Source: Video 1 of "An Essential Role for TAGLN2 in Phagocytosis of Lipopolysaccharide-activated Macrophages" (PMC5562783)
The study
The authors use peritoneal macrophages from wild-type and TAGLN2-knockout mice, with or without activation by bacterial lipopolysaccharide (LPS), and test what TAGLN2 does in actin dynamics and in the uptake of particles and bacteria.

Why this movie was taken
It belongs to a set of four (wild-type or knockout, without or with LPS). By caption and file order this is the wild-type, no-LPS condition: mouse peritoneal macrophages cultured for 24 h without LPS, with live GFP-expressing E. coli (2 × 10^6) added before imaging on a confocal microscope. Left panel: GFP fluorescence (green, pseudo-coloured), which reports the bacteria; the macrophages carry no fluorescent marker. Right panel: grey transmitted-light view, apparently of the same field, showing cells and bacteria. The caption states one image every 10 s for 15 min, but the clock printed at lower left runs from about 0 to 29 min 54 s, so the true interval and duration are uncertain. No scale bar is visible.

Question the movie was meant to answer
Do resting wild-type macrophages interact with or take up live E. coli, and if so, how much, where and when?

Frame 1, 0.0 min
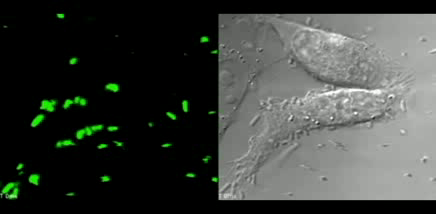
Two resting peritoneal macrophages share the field with live E. coli, and the flat, granule-bearing edge of a third cell lies beside them. The upper cell is a compact oval; the lower one is stretched, with a rounded body and a long, ruffled tail. Macrophages normally catch bacteria with surface receptors, then polymerise actin to push membrane around them, seal a phagosome and move it inward to be acidified. Without LPS these cells are unprimed, though bacterial LPS could begin activating them during filming. The experiment asks how well this basal machinery works in cells that can make TAGLN2, an actin-binding protein reported to be scarce in resting peritoneal macrophages and to rise with LPS (PMC8060441).

The bacteria have already met the lower cell. GFP-positive rods and clumps line both margins of its body and gather along its tail, while the upper cell has few GFP signals over it. The fine spikes at the end of the lower cell farthest from its tail are probably filopodia or retraction fibres, so that end need not be leading. Most GFP signals keep rod outlines, consistent with intact bacteria, but a single view cannot separate adhesion from engulfment. Rounded granules inside both cells lack matching GFP in many places, so they could be ordinary vacuoles. Other bacteria are free of the cells, and some are drawn into zigzags, probably by swimming during the scan. Uptake would appear as a rod moving from the margin into the body and then travelling with the cell.

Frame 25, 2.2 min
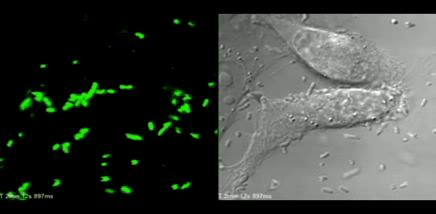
The lower macrophage is accumulating bacteria faster than it visibly takes them in. Along its upper margin, near the base of the tail, a GFP-positive cluster grew within the first 0.7 min and then kept almost the same position and outline, so these rods are held, probably by surface receptors, bacterial adhesins or each other. Each can still be made out in transmitted light along a knobbly cell edge, though less sharply than at first. A second cluster built up at the blunt end, where the fine spikes have become hard to see. Filopodia may have caught rods and shortened, but a focus shift or crowding could also hide them.

Capture is not uniform: the lower margin and tail now carry fewer rods, and without clear inward movement this loss fits detachment or a focus change as well as uptake. The upper cell still holds few. Many other bacteria change place between frames and smear into zigzags during scanning, so they are probably swimming and keep supplying new contacts. No engulfment is demonstrated yet.

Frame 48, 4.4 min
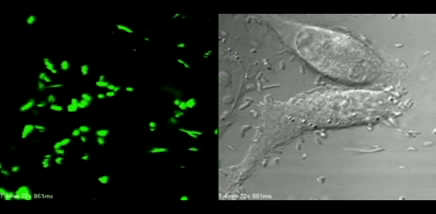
The lower macrophage is moving its edge past bacteria it already holds, the first sign that capture is turning into uptake. Near the base of the tail, the rods of the upper-margin group sat on a knobbly edge at 2.2 min; by 4.4 min a smoother cell edge runs outside most of them, and the innermost have shifted slightly into the body. Their outlines in transmitted light fade into the texture of the cytoplasm, while free rods stay sharp and the group's GFP stays bright. Membrane has probably risen around them, though rods lying above or beneath a spreading edge could look similar. In other macrophages, a lamellipodium can engulf E. coli within about two minutes and without opsonins (PMC3791455).

The outer chain of the group disappeared between 3.0 and 3.3 min. Those rods had probably clung mainly to each other and detached. Farther along, rods collected in the gap between the two macrophages, so capture may be helped by trapping in this narrow space.

On the lower margin, two pairs of rods barely moved as the dark cell edge drew level with them; two rods that arrived by 3.3 min are still outside.

The tail lost its thin curved edge and looks narrower, probably through actomyosin-driven retraction.

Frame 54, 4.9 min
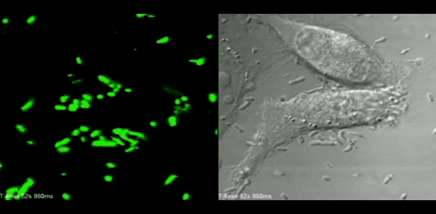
The lower macrophage holds its enclosed rods steady while swimming E. coli come and go around it, so contact does not always become capture. The compact group near the tail base keeps its place through four scans about 10 s apart, and the cell edge beside it draws into a smoother line running outside most of its rods. Rods along the lower margin also keep their places. Loose rods just beyond the upper margin vanished within one such step, probably by swimming off. An oblique streak beside the lower margin likewise lasted one scan, and the wavy, elongated group now there appeared in the last. These are probably moving bacteria drawn out during scanning, so they should not yet be counted as bound.

In the gap between the cells, an outer rod changed angle while its neighbours stayed, suggesting tethering at one end. A dim, stationary GFP streak near the cells' shared end could be an out-of-focus bacterium or one losing GFP fluorescence in an acidifying phagosome; this view cannot decide. No further rod visibly crosses the edge in these 30 s.

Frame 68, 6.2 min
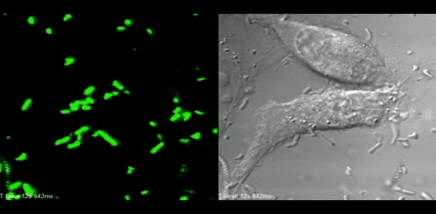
The lower macrophage has closed a smooth, continuous edge outside the upper-margin group, so uptake of these rods is now likely. From about 5.8 min the bulges that marked single rods are gone and nearly all the group's GFP lies inside the cell outline. Some rods could still lie above or beneath the cell, since depth is not shown.

Other bacteria are only tethered. Beside the lower margin, a long rod swings outward and returns to nearly the same angled position several times, next to a short rod that stays put. It is probably held at or near one end, by the macrophage or the short rod, and driven by flagella or fluid. The last note dismissed the whole elongated group there as uncaptured, but this rod seems to have stayed; the wavy remainder was gone within one scan.

Rods in the gap between the cells still swivel, drop off or are replaced. The dim streak at the cells' shared end fades gradually while neighbours stay bright, consistent with phagosomal acidification quenching GFP, but equally with drift out of focus.

The tail narrows further, probably by continued actomyosin contraction.

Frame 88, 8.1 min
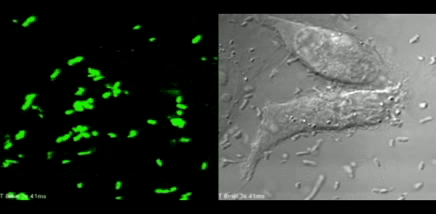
The lower macrophage is carrying enclosed bacteria with it and takes in another rod, while its tail contracts. The tail tip draws toward the body and narrows, probably through actomyosin contraction. The outermost rod of the upper group, now inside the cell outline, moves toward its neighbours by about half its length, in one direction, while a lone rod off the cell stays put. Such slow, directed movement suggests that cortical actin or an early phagosome is carrying it.

On the lower margin near the blunt end, a short rod that was level with the dark cell edge at 6.2 min lies inside that edge by about 7.5 min, turned parallel to it and still bright. This is probably another uptake, though a rod slipping under the edge would look the same.

Swimming cells still come and go. The long angled rod beside the lower margin is gone by 6.5 min, so its tether was weak or broke. New rods join that margin by 8.1 min, and a denser clump persists outside the blunt end from 7.8 min. Contacts along the upper macrophage keep changing, so they are not yet captures.

A dim streak is visible again at the cells' shared end; if it is the same bacterium, its earlier fading was more likely a focus change than quenching.

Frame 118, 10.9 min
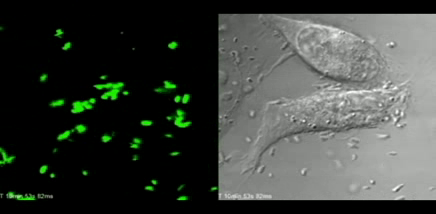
The lower macrophage is drawing its enclosed rods together in steps. In the upper group, inside the cell outline, the outermost rod held its position until about 9.5 min, then closed on its neighbours and touched the group by 10.4 min. An angled rod near the lower margin stayed put, so stage drift is unlikely; cortical actin flow or movement of early phagosomes is probably pulling it, while the tail tip retracts slightly further.

Along the lower margin, a smooth dark edge now runs outside that angled rod and its elongated neighbour, which has become rounder without leaving its site. Membrane has probably advanced around both; the rounding could be a rod tilting end-on or pivoting. Their GFP stays bright, so quenching in an acid phagosome is not evident.

Swimming cells continue to visit and leave, yet core groups persist in the gap and outside the blunt end. At the cells' shared end, the dim streak persisted until 9.9 min, then bright rods appeared there: new arrivals or refocusing, but no evidence of digestion. The upper macrophage meanwhile extends a thin process toward the third cell; it is clear by 9.8 min, stands out further by 10.9 min and has little GFP along its shaft.

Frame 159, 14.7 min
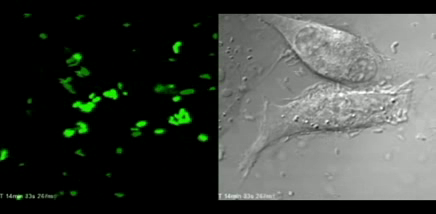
The lower macrophage is now pushing ruffles out beyond bacteria that already lie inside its outline. Beside the upper cell, its margin bulges outward between 12.8 and 14.7 min and carries a spiky fringe, much of it without matching GFP, so probably actin-driven ruffles or filopodia. The outermost rods in this gap left by about 12.2 min; the compact group behind the fringe stays bright but shows no rod outlines in transmitted light. The clump outside the blunt end, by contrast, keeps sharp outlines with equally bright GFP, so the two groups probably differ in position: one enclosed, one on the surface. No phagosome membrane is visible.

The tail keeps thinning, and its base withdraws, leaving a narrow process probably still anchored to the substrate. Inside the lower margin, one rod shifts slightly toward the body. Its rounded neighbour later looks hooked, favouring pivoting or overlap over the end-on tilting suggested earlier.

The blunt-end clump enlarges into a ring, probably by new arrivals sticking. The streak at the cells' shared end dims and returns, again favouring focus or movement over acid quenching.

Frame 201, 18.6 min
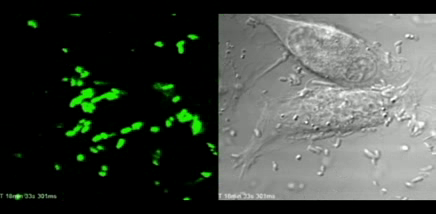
The lower macrophage is catching a second wave of bacteria along most of its perimeter, faster than it encloses them. The GFP area that stays in place along its two long margins grows about 1.7-fold between 14.5 and 18.6 min. Beside the upper cell, newcomers from about 15.6 min pack against the older group by 17.3 min. They have sharp outlines in transmitted light, as rods on the surface should, while the older group behind them has bright GFP but no clear outlines. On the lower margin, rods add one after another to those already held, forming a broken chain outside the dark cell edge by 18.6 min. A fresh clump joins the blunt end last. Each added rod gives others something to stick to, so some contacts may be bacterium to bacterium.

The spiky fringe thickened with rod shapes that largely match GFP, so part of what I read as ruffles was probably bacteria. Two short rods part from the lower-margin group and lie a little farther into the body from about 15.6 min, among the cell's granules, a sign of slight inward movement.

The blunt edge loses its square outline and the tail fades to strands, probably as the cell contracts and rounds up.

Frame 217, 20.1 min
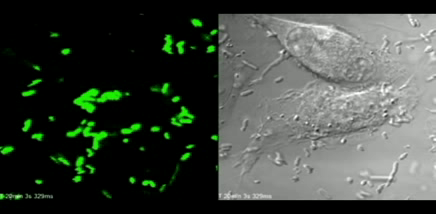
The lower macrophage is now bringing its newly caught bacteria inside its outline while extending ruffles beyond them. Beside the upper cell near the tail base, the newcomers still had sharp outlines at 18.6 min; by 20.1 min these have faded into the texture of the cell although their GFP is as bright as before. A fine fringe without matching GFP grows from this margin from about 19.0 min and reaches beyond the group, so it is probably actin-driven membrane. The ring outside the blunt end stays sharp throughout, so a general loss of focus cannot explain the fading. Engulfment is likely, although rods beneath an advancing ruffle could look similar.

Not every contact held. The fresh clump I described as joining the blunt end left within one 10 s scan, and the remaining ring loosens into separate rods by 20.1 min. On the lower margin, one rod pivots from 19.6 min and bridges two groups, while newcomers extend the chain outward, away from the cell; this favours bacterium-to-bacterium sticking. The rods near the tail base stayed bright and did not move deeper. Free bacteria dim briefly near 19 min, probably through frame blending rather than GFP loss.

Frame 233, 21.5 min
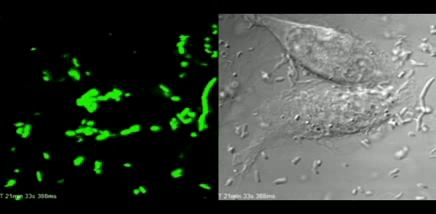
The lower macrophage keeps its core catch but loses the bacteria stacked outside it. The chain growing outward from its lower margin is gone by 20.3 min, so the sticking between bacteria I favoured earlier was weak, or those rods were only passing. The rods beside the margin stay and settle into a flatter line, and by 21.4 min a thin, ruffled cell edge can be followed outside much of them. The cell is probably advancing membrane over this second group too. The blunt-end ring, which I described as loosening, closes again by 21.5 min and still lies outside the body; the long curved bacterium beside it, perhaps filamentous, has only just appeared and is not yet a capture.

The upper macrophage is active too: its thin process, without matching GFP along its shaft, shortens over about a minute. It is probably a filopodium or retraction fibre being withdrawn, and it brings no rod visibly with it.

Ruffles still extend past the upper group, whose rods remain bright, have lost their outlines and go no deeper. They are probably held just under the cell edge, but a closed phagosome is not shown.

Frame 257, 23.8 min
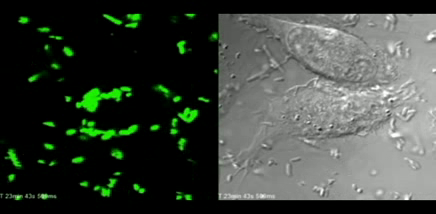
The lower macrophage now has a nearly fixed catch, most of it inside its outline. Along its lower margin, the chain and the two short rods just inside it keep their places throughout, as free bacteria are replaced from scan to scan. The chain's outlines in transmitted light soften while its GFP stays bright, and cell edge lies outside much of it, so these rods too are probably being enclosed rather than only stuck on. At 23.0 min the held rods stay bright while their surroundings fill with faint shapes, probably blended frames that dim only the moving cells.

The upper group packs tighter: the notch between its rods fills by 23.4 min, without movement deeper into the body. Cortical pulling, pivoting or one added rod could each do this. A thin process with no matching GFP along its length stands out above this group by 23.4 min and persists, probably an actin-supported filopodium or ruffle edge; it has not visibly wrapped a rod.

The long curved bacterium left within one scan. The blunt-end ring, still sharply outlined outside the body, fills and then opens by 23.8 min, so its repeated closing and loosening probably reflects rods swivelling on their attachments rather than progress toward engulfment.

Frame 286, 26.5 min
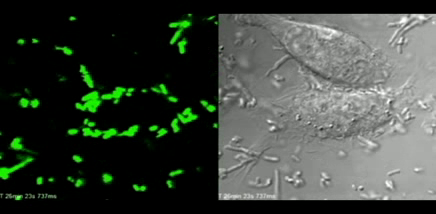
The lower macrophage keeps its catch through another stretch of contacts, with most of it inside the cell outline but no deeper. The chain along its lower margin and the two short rods just inside hold position throughout and stay bright, and the chain's rods no longer stand out in transmitted light. The upper group, which I described as packing tighter, reopens slightly: a slit separates its upper rod from the rest by 26.0 min and widens by 26.5 min. The rods can therefore still shift against one another, as on tethers or in loose compartments. A new string of rods touches this group only at the end, so its capture is undecided.

Long, straight rods gather by 25.5 min among the tail strands, and one GFP-positive rod stays there, perhaps snagged on retraction fibres. They could be filamentous bacteria or end-to-end chains. Similar rods nearby have little or no GFP, perhaps because they lie outside the confocal plane or express none. Missing GFP therefore identifies membrane less securely than I assumed. The upper cell's rod-like process stands where its earlier extension did and carries little GFP, so it is probably cell membrane rather than a bacterium.

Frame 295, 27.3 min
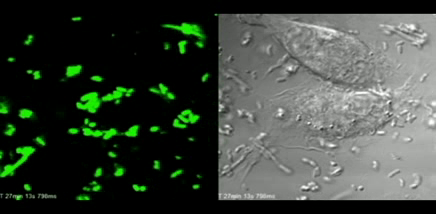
The lower macrophage gains no lasting catch in these 50 s and keeps the bacteria it already has just inside its outline. The string of rods touching its upper group at 26.5 min left by the next scan, so it was only passing. That group keeps its slit, and the lower-margin chain and its two inner rods hold still and bright. At the blunt end, an elongated rod adds to the clump by 26.7 min but is gone by 27.1 min, leaving a loose ring outside the body. Rods at the cells' shared end merely swivel.

The tail strands trap bacteria more passively. The GFP-positive rod stays, and a shorter one joined to its end from 26.6 min also persists. A long rod with little GFP swings around its snagged end, bends at 26.9 min and straightens again, as a filamentous bacterium or flexible chain would. Retraction fibres can probably hold bacteria without any phagocytic response. A fresh clump beside the upper macrophage's process appears only at the end, so its capture is undecided.

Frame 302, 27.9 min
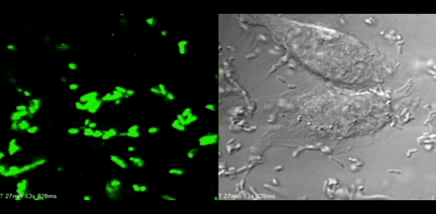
The lower macrophage's catch stays fixed for another 40 s, while bacteria on the thinned tail prove only loosely held. The lower-margin chain, its two inner rods and the slit-bearing upper group stay bright and in place inside the cell outline. At the blunt end, a rod projects from the ring by 27.8 min and is gone at the next scan, leaving the group more compact, which is again exchange or swivelling at the surface rather than uptake.

Among the tail strands, the shorter rod leaves the GFP-positive one by 27.8 min, and the longer rod then swings to a flatter angle. My earlier reading of both as lastingly trapped was too strong. The weakly fluorescent long rod also loses its place by 27.8 min. A curved, similarly dim chain then lies along a strand below the cell, perhaps the same bacterium.

The clump beside the upper macrophage's process leaves by 27.8 min, but the forked process remains with little matching GFP, favouring a cell extension. Whether the enclosed rods sit in sealed phagosomes is still not shown.

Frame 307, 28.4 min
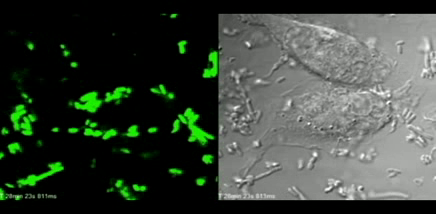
The lower macrophage keeps its enclosed rods just inside its outline, while its blunt end picks up more bacteria on the surface. The lower-margin chain, its two inner rods and the slit-bearing upper group stay bright and in place. At the blunt end, rods line up side by side by 28.2 min, and an elongated cluster joins them by 28.4 min. These newcomers probably stick partly to rods already held, and earlier additions here left within a scan or two, so they are not yet a lasting catch.

Among the tail strands, the long GFP-positive rod dims along its outer half at 28.1 min, then brightens as a small clump joins that end and stays. Such quick recovery favours tilting through the focal plane over quenching. The curved chain below the cell shifts, then is replaced by separate rods by 28.4 min, while the strand remains, so that chain was only loosely caught. No further rod visibly enters the body.

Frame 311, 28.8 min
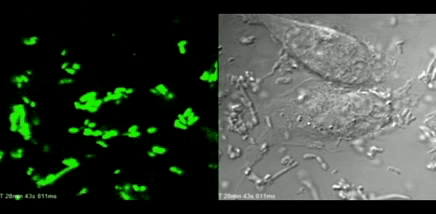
The lower macrophage sheds the latest bacteria at its blunt end and keeps those nearest the cell, so hold at this surface still depends on direct contact. The elongated cluster that joined there at 28.4 min remains at 28.6 min but is gone by 28.8 min, leaving only a faint GFP haze nearby. It probably stuck to other bacteria and swam or drifted off. A rod now lies against the inner side of the remaining group, from 28.6 min. A separate clump beneath this end visits for a single scan.

The lower-margin chain loses the rod lying just beyond its tail-side end, but the enclosed core, the two inner rods and the upper group stay bright and in place. At the cells' shared end, two splayed rods close together, probably by pivoting.

Among the tail strands, the long rod and the clump on its outer end shift together toward the cell body by 28.6 min, so this rod is less firmly anchored than I suggested. Sliding or re-snagging explains so quick a shift better than cellular transport. New rods beside the upper cell's process are undecided, and no new rod crosses a cell edge.

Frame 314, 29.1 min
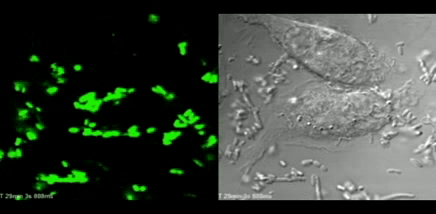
The lower macrophage keeps its enclosed core catch through two more 10 s scans, neither releasing it nor carrying it deeper. The upper group, lower-margin chain and two inner rods stay bright and in place, while a rod lying just outside the chain leaves by 29.0 min. A clump beneath the blunt end lingers, and by 29.1 min a similar clump lies closer to that end, with further rods next to the held group; these contacts are too new to call captures.

Among the tail strands, the long GFP-positive rod swings flatter in one direction over both steps, with its outer end moving away from the cell body. That supports pivoting around a snag rather than cellular transport, as does the exchange of the clump near its outer end.

Beyond the tail, a dense bacterial clump breaks into separate GFP signals while many rods remain in transmitted light, so dispersal and focus both contribute. Rods crowd the upper cell's process, partly matching GFP and blurring the distinction I made between extension and bacteria. No new engulfment is visible.

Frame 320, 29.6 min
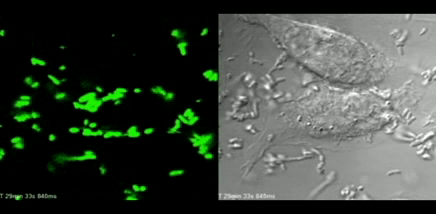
The lower macrophage still keeps its core catch inside its outline while looser contacts outside turn over. Its upper group, lower-margin chain and two inner rods stay bright and in place for another 30 s, neither shed nor carried deeper, as early phagosomes parked near the cell edge would look; rods pinned above or beneath the cell remain possible. At the blunt end, the clump I called too new leaves within one scan. By 29.4 min a rod hangs off the held group and larger clumps gather farther out, again too recent to count as capture.

Among the tail strands, the long GFP-positive rod moves bodily toward the cell, tilting and then flattening, while its attached clumps change. My reading of pivoting around a fixed snag was too simple; sliding, drift or swimming probably contributes.

Around the upper cell's process the crowd thins, leaving a slender shaft with patchy GFP, probably an extension carrying a few bacteria. A pale, angular shape appears in the gap by 29.6 min with only faint GFP nearby; it could be a ruffle or an out-of-focus bacterium.

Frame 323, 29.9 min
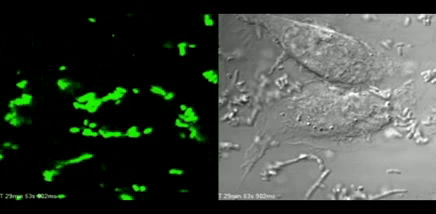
The lower macrophage ends the movie with its core catch just inside its outline and other bacteria on its surface. Its upper group, lower-margin chain and two inner rods stay bright and in place, while a lone rod near the thinned tail base leaves by 29.9 min. At the blunt end, the outer clumps disperse and a short string of rods now hangs from the held group, too new to count as capture.

Among the tail strands, the long GFP-positive rod tilts again, dims along its length at 29.8 min and recovers at the next scan, as expected for movement through focus rather than quenching. It now forms part of an arch whose far side has little GFP, probably linked or overlapping bacteria. The pale shape in the gap is gone by 29.8 min, favouring a passing bacterium over a ruffle. One GFP spot persists on the upper cell's process.

Overall, this resting wild-type cell caught E. coli at its margins and its edge moved past many of them, so it probably took them up; a view without depth or a membrane marker cannot prove closed phagosomes.

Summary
Macrophages normally catch bacteria with surface receptors, then use actin to wrap and internalise them. Here the lower macrophage bound E. coli from the start and probably took many in. By 2.2 min it held groups along its upper margin and blunt end, while many bacteria swam past. Between about 3 and 6 min its edge advanced outside the upper group near the tail base: the rods lost their outlines in transmitted light, shifted slightly inward and kept bright GFP. One rod near the blunt end came inside the lower edge by about 7.5 min, and a lower-margin group was inside by about 10 min. Meanwhile the tail narrowed and later thinned to strands, probably through actomyosin contraction. A second wave of bacteria bound from about 15.6 min. Its upper part lost its outlines by 20.1 min as ruffles extended beyond it, and the lower chain softened by about 23 min. From 21.5 min to the end these groups stayed nearly fixed and bright. Rods outside the blunt end kept sharp outlines throughout, so loss of focus does not explain the change. The upper macrophage held few bacteria and extended and withdrew a thin process.

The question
Yes for interaction, and probably for uptake. Bacteria bind from 0.0 min, mainly to one cell. Uptake is likely near the tail base from about 3 to 6 min and again from 18.6 to 20.1 min, and along the lower margin by about 7.5 to 10 min and again by 23 min. The stationary GFP area along the two long margins roughly doubles between 14.5 and 21.5 min, then levels off. Rods overlap too much for an exact count. No frame shows a cup closing, and rods above or beneath the cell would look similar. Lasting GFP gives no sign of acid quenching, but does not exclude early phagosomes. In the companion movies, an LPS-treated wild-type cell gathers far more bacteria, while unstimulated knockout cells keep few for most of the movie. With one field each, this cannot establish what TAGLN2 does.

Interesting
1. The neighbouring macrophages differ: the lower gathers many bacteria, the upper few. Receptor levels, activation or local bacterial supply could explain this. The difference is clear, but only two cells are compared. Score many cells after staining receptors and outside bacteria.

2. Ruffles extend past bound rods just as the rods lose their outlines. In other macrophages, filopodia hold E. coli until a lamellipodium slides under them (PMC3791455); the same may happen here, which is a guess. Image membrane, F-actin and bacteria in 3D, with an outside-only antibody to E. coli.

3. Late in the movie, clumps and long rods or chains gather around the thinned tail, some with little GFP (27.9 and 29.9 min), and none is seen to enter the cell. Filamentous E. coli are engulfed less than rods by other macrophages (PMC11410268). Filamentation, chaining or focus could explain the shapes. Use membrane and DNA dyes in z-stacks, with bacteria-only controls.

